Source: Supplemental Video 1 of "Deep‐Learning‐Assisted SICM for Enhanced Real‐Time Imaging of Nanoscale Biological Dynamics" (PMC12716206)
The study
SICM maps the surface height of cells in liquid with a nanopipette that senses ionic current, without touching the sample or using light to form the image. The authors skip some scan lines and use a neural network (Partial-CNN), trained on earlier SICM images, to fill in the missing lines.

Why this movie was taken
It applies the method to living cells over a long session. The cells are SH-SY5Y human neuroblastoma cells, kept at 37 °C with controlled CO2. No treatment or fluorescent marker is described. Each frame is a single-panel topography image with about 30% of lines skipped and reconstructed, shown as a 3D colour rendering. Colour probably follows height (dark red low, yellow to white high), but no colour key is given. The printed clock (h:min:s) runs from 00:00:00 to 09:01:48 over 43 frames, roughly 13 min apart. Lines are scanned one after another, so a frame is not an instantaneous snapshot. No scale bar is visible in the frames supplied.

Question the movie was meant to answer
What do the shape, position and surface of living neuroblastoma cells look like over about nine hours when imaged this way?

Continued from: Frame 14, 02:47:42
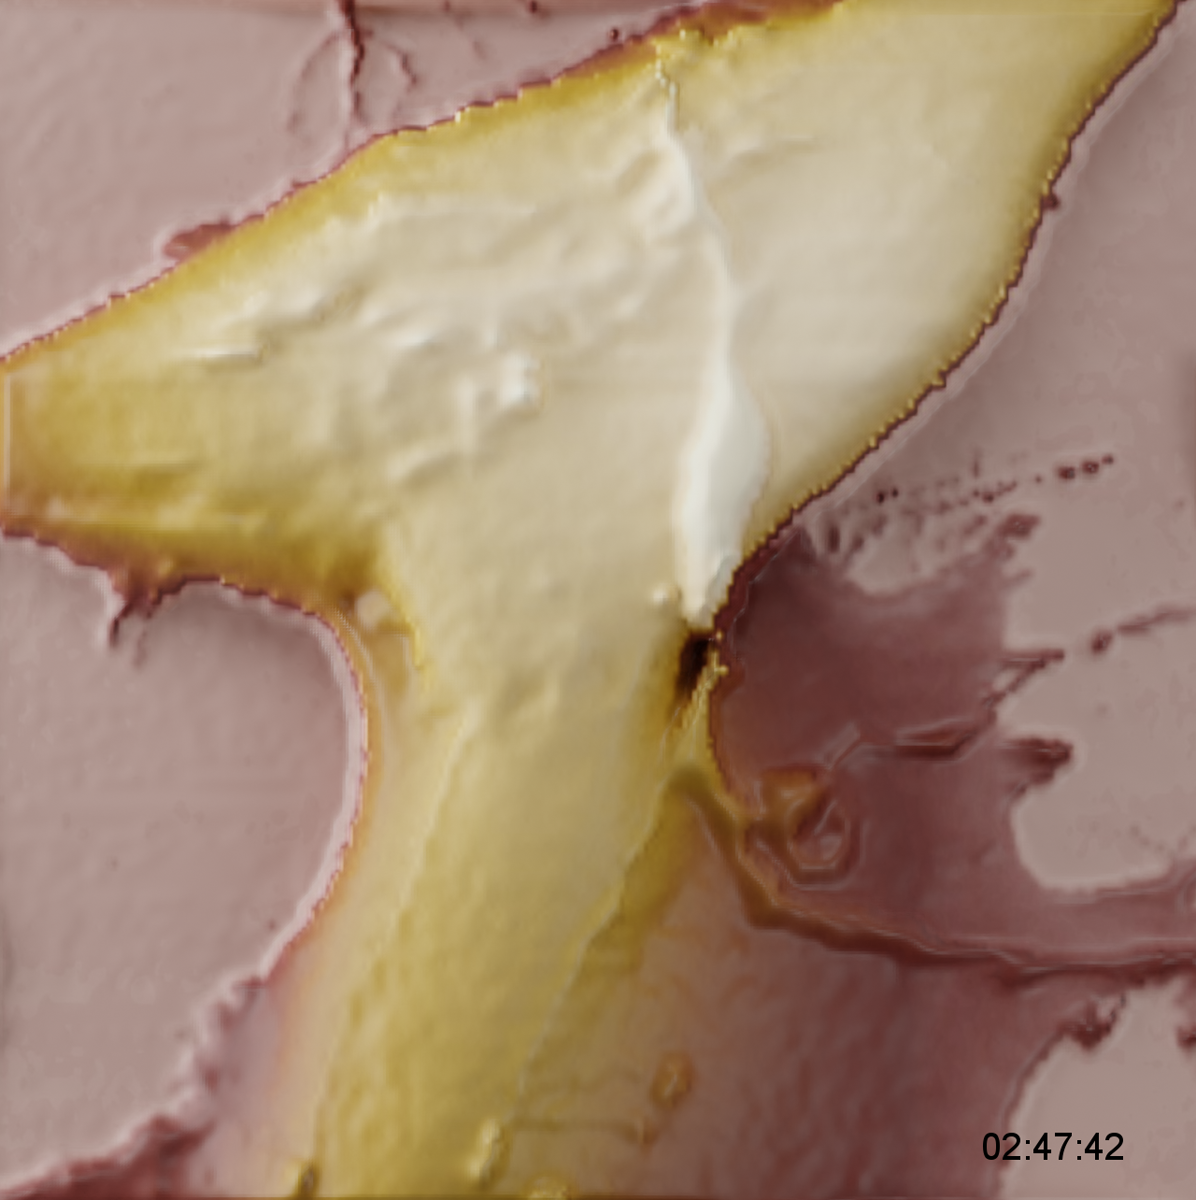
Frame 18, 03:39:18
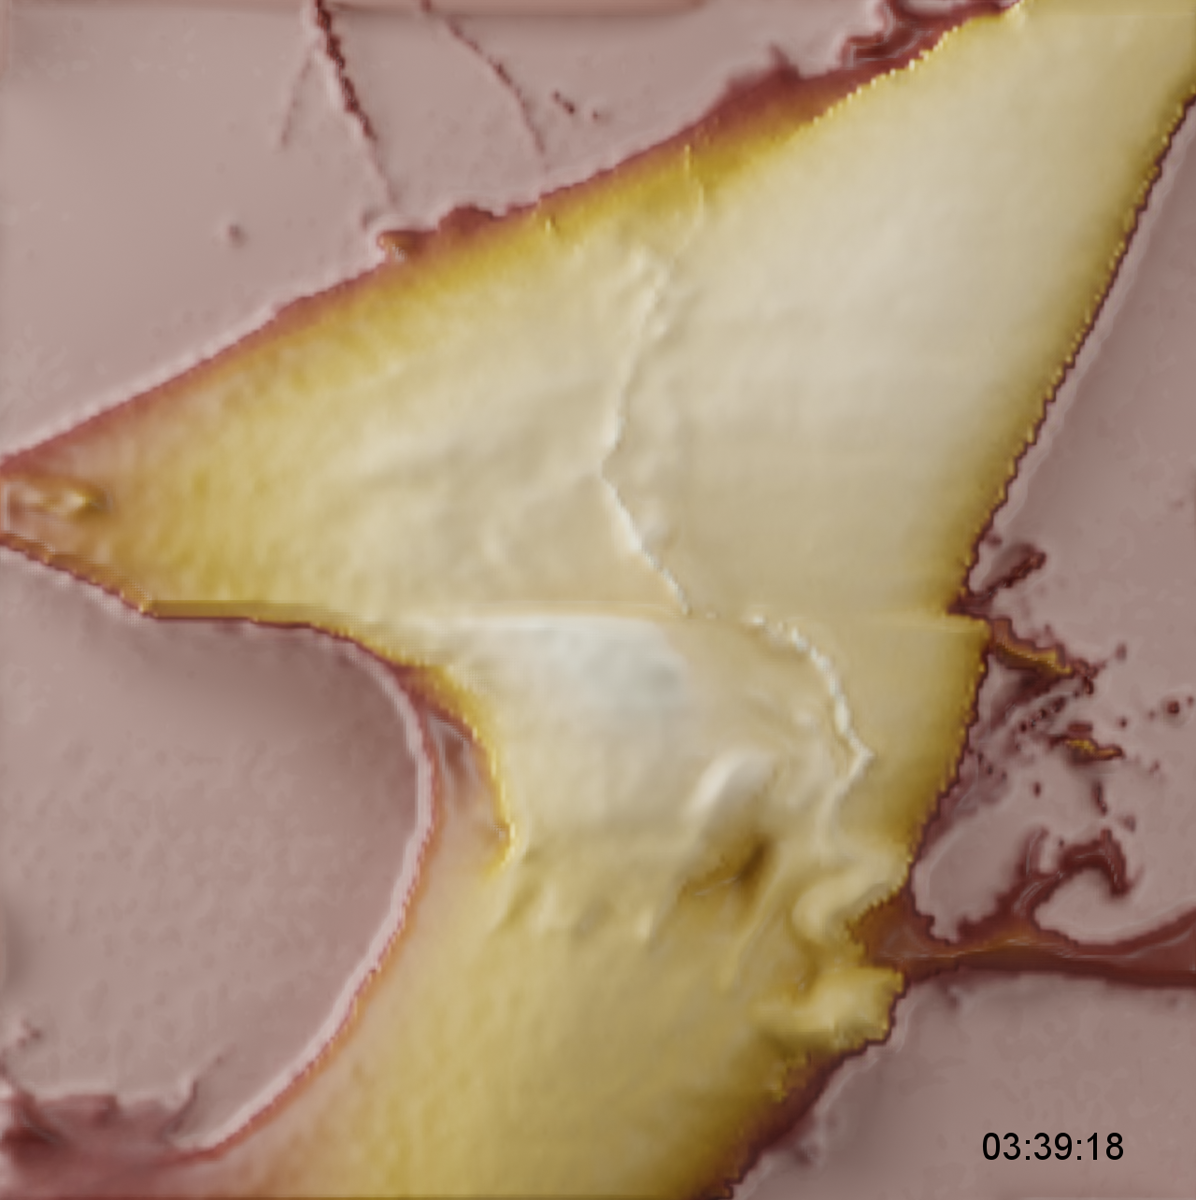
The central cell is giving up its low sheet, while the taller cells crowd into the space and shift toward that side. The sheet thins and frays in stages, leaving spikes, dotted trails and one robust outward process, which suggests that adhesions fail piecemeal while actomyosin draws membrane inward. The process may survive because it is better anchored or stiffened by microtubules.

The cell beyond the cable has advanced along its flank onto this vacated ground. The finger-edged neighbour has withdrawn its outer margin, re-exposing substrate strands, and its rear has narrowed. This weakens the earlier picture of steady advance toward those strands; its mass is being redistributed.

The pit beside the cable closed early, and the tall bulge persisted while changing position, then disappeared in the last 13 minutes, leaving a thin, winding ridge. That supports a remodelling cell border, though the bulge's contents remain unknown. A tall mound now rises below an abrupt line crossing all the cells; movement or a scan jump there makes its height and sudden appearance uncertain.

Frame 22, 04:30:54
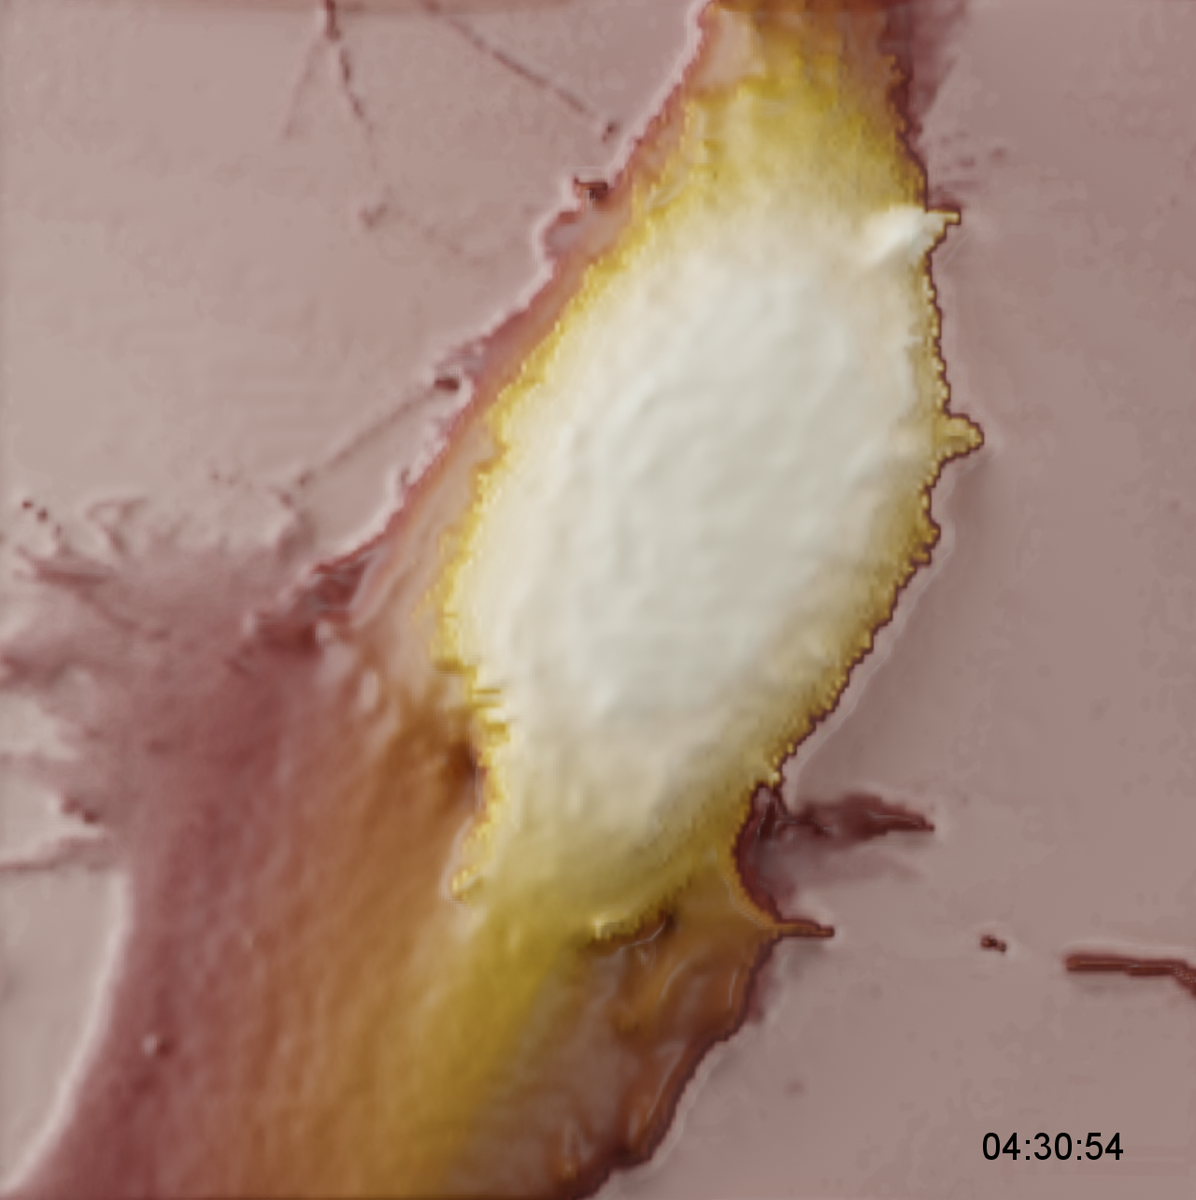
The cells are pulling their mass off the substrate into a tall, compact body while a low sheet spreads beside it. The finger-edged neighbour's long rear withdrew within the first 13 minutes, leaving dotted trails as the upper membrane wrinkled, perhaps because recoil left surplus membrane. The wrinkles then smoothed and the mass gathered into a steep-sided ovoid dome, while the fixed substrate strands rule out drift. Actomyosin contraction with weakening adhesions probably drives this; nucleus-led body movement or early mitotic rounding could look similar. The winding border vanished early, so I cannot tell whether the dome is one cell.

The robust outward process did not survive, as I had suggested: it thinned to a thread, then broke into beads and a distant remnant, leaving a short spike. Failure under tension fits, though skipped lines may exaggerate the gaps.

Beneath the dome's retreating flank, the low sheet has fanned out with spiky fronts, probably by actin-driven protrusion. Its apparent thinning may partly reflect a height scale stretched by the dome.

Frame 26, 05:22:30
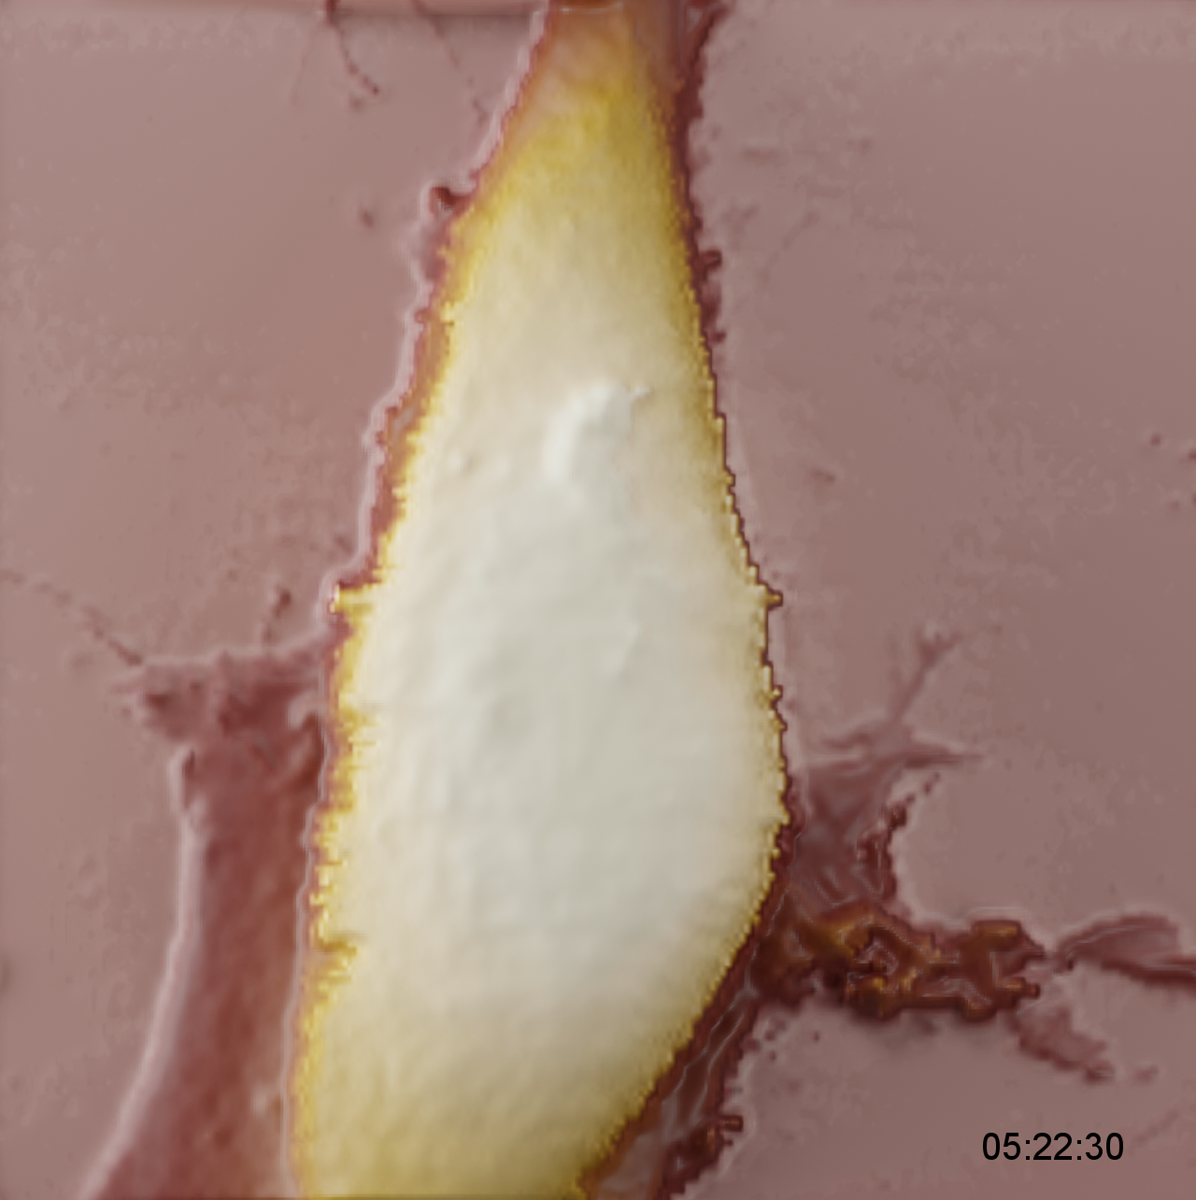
The rounded-up mass is on the move again: it has lengthened into a teardrop, with its tall body pushing onto the low sheet and a narrowing tail behind. The tail's outer flank withdrew as its opposite flank slid over fixed substrate strands, so this is cell movement, not drift. Actomyosin squeezing at the rear, with the nucleus carried forward, would fit. Such elongation makes mitotic rounding less likely.

The sheet's spiky fan collapsed within the first 13 minutes to a concave edge held at one point, then narrowed to a strip as the body covered it. Height cannot show whether the sheet is being overridden or absorbed.

On the opposite side, the cell rebuilt the outward process I had called lost. A new lamella and thin process reached the remnant, pulled back, then extended again and thickened into a crumpled, ruffle-like arm. Surviving adhesions or residual membrane along this path may favour repeated actin protrusion.

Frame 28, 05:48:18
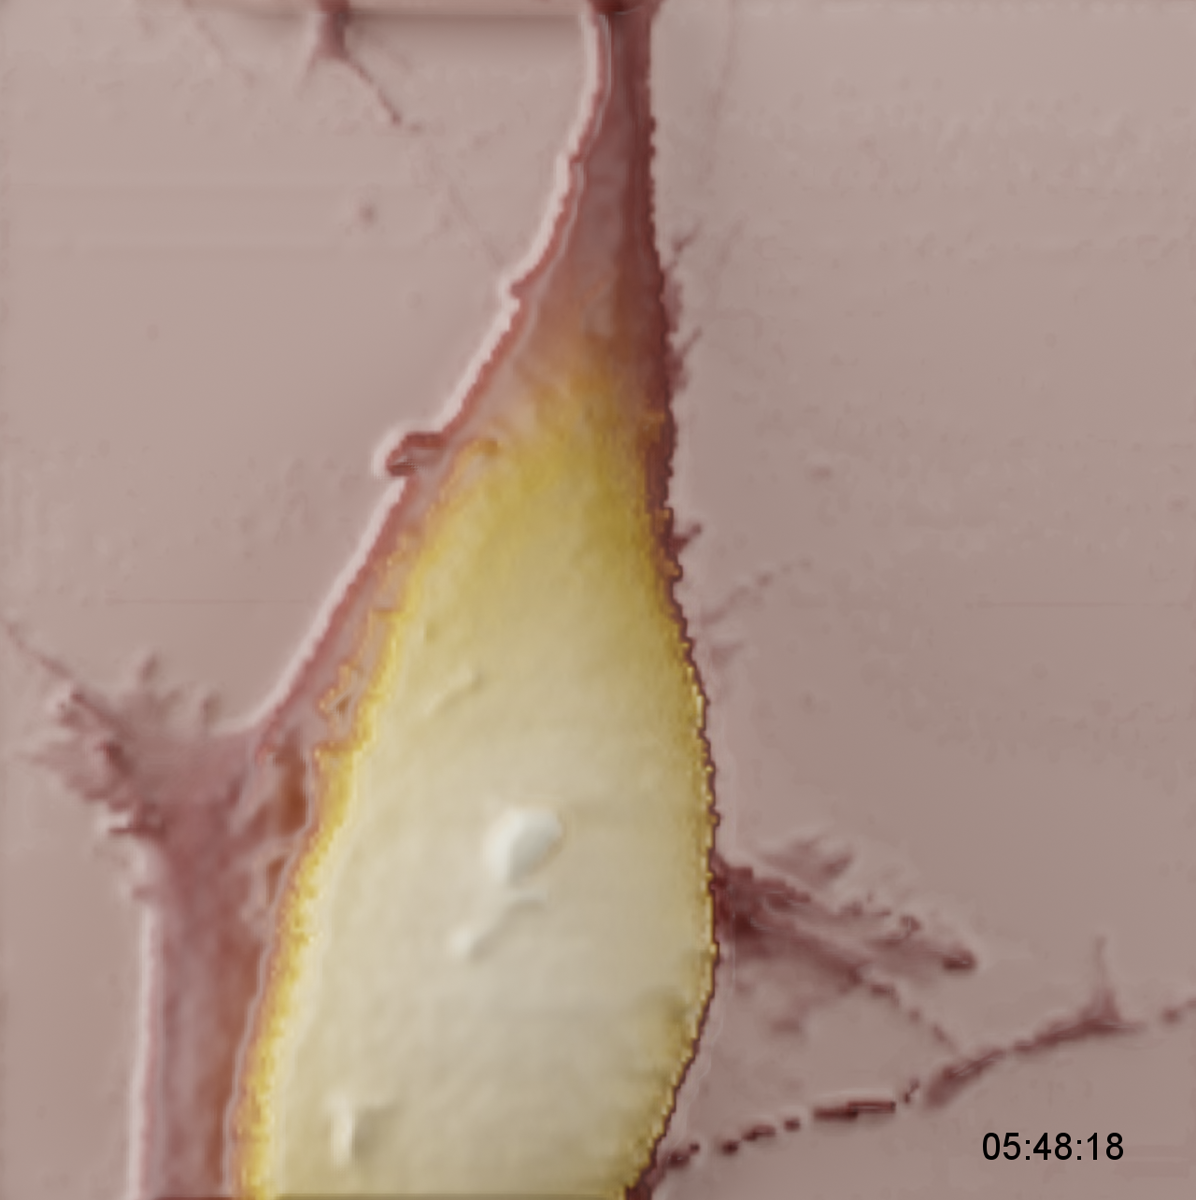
The cell is hauling its body forward and drawing its rear into a thin stalk. Its thick part has moved steadily away from the tail while small substrate marks stayed put, and short spikes beside the stalk look like retraction fibres. This strengthens the earlier migration reading: the rear still holds while actomyosin probably moves the nucleus and cytoplasm. A smooth surface lump, perhaps a bleb, fold or attached particle, has travelled with the body, so it is not simply swept rearward.

The crumpled arm flattened into a thin process within 13 minutes, then became a beaded strand. Its outer end barely moved as its root travelled with the body, which suggests anchorage and tension; some gaps may come from skipped lines. A separate frayed lamella remains above it.

On the other flank, the low sheet was not fully covered as it had seemed. It has spread a spiky fan outward, probably by actin protrusion, and a low margin now joins it continuously to the tail, so it may belong to the same cell.

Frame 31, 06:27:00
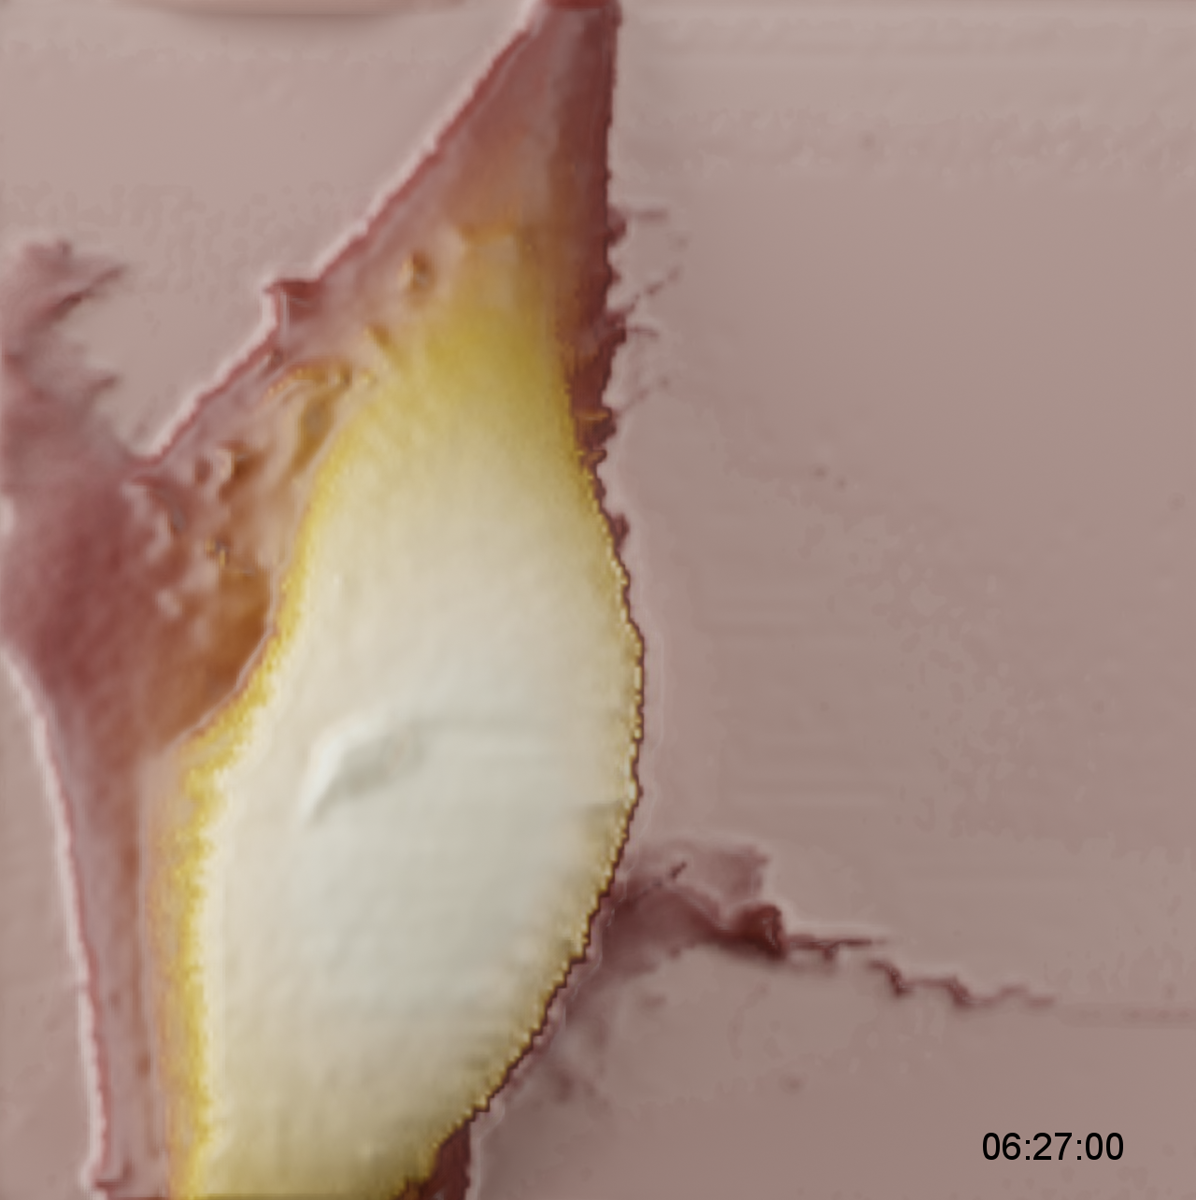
The cell has stopped hauling its body away from the stalk and is now turning its mass back toward it and toward the low sheet. The body moved forward little if at all up to 06:01, then reversed: its far end narrowed, exposing floor, while thick cytoplasm pushed into the stalk's broadening base. Small substrate marks stayed in place, so drift is unlikely. My earlier forward-migration reading was therefore too persistent.

The sheet probably leads this turn. Its spiky fan surged outward between 06:01 and 06:14, and the thickened, ruffled membrane behind it strengthens the case for one continuous cell. Actin protrusion there, with myosin drawing in the opposite flank, would fit.

On that flank, the frayed lamella withdrew to a thin spike by 06:14. In the last 13 minutes a crumpled lamella grew out from about the same place. The beaded strand now runs outward from its tip and still reaches about the same distant point, but its former course near the cell is bare, so its root either swung along with the body or was replaced. This supports repeated protrusion from one site, with a far anchor that holds, more than growth along a fixed track. The surface lump has flattened into a slanting ridge, more like a membrane fold than a rigid particle.

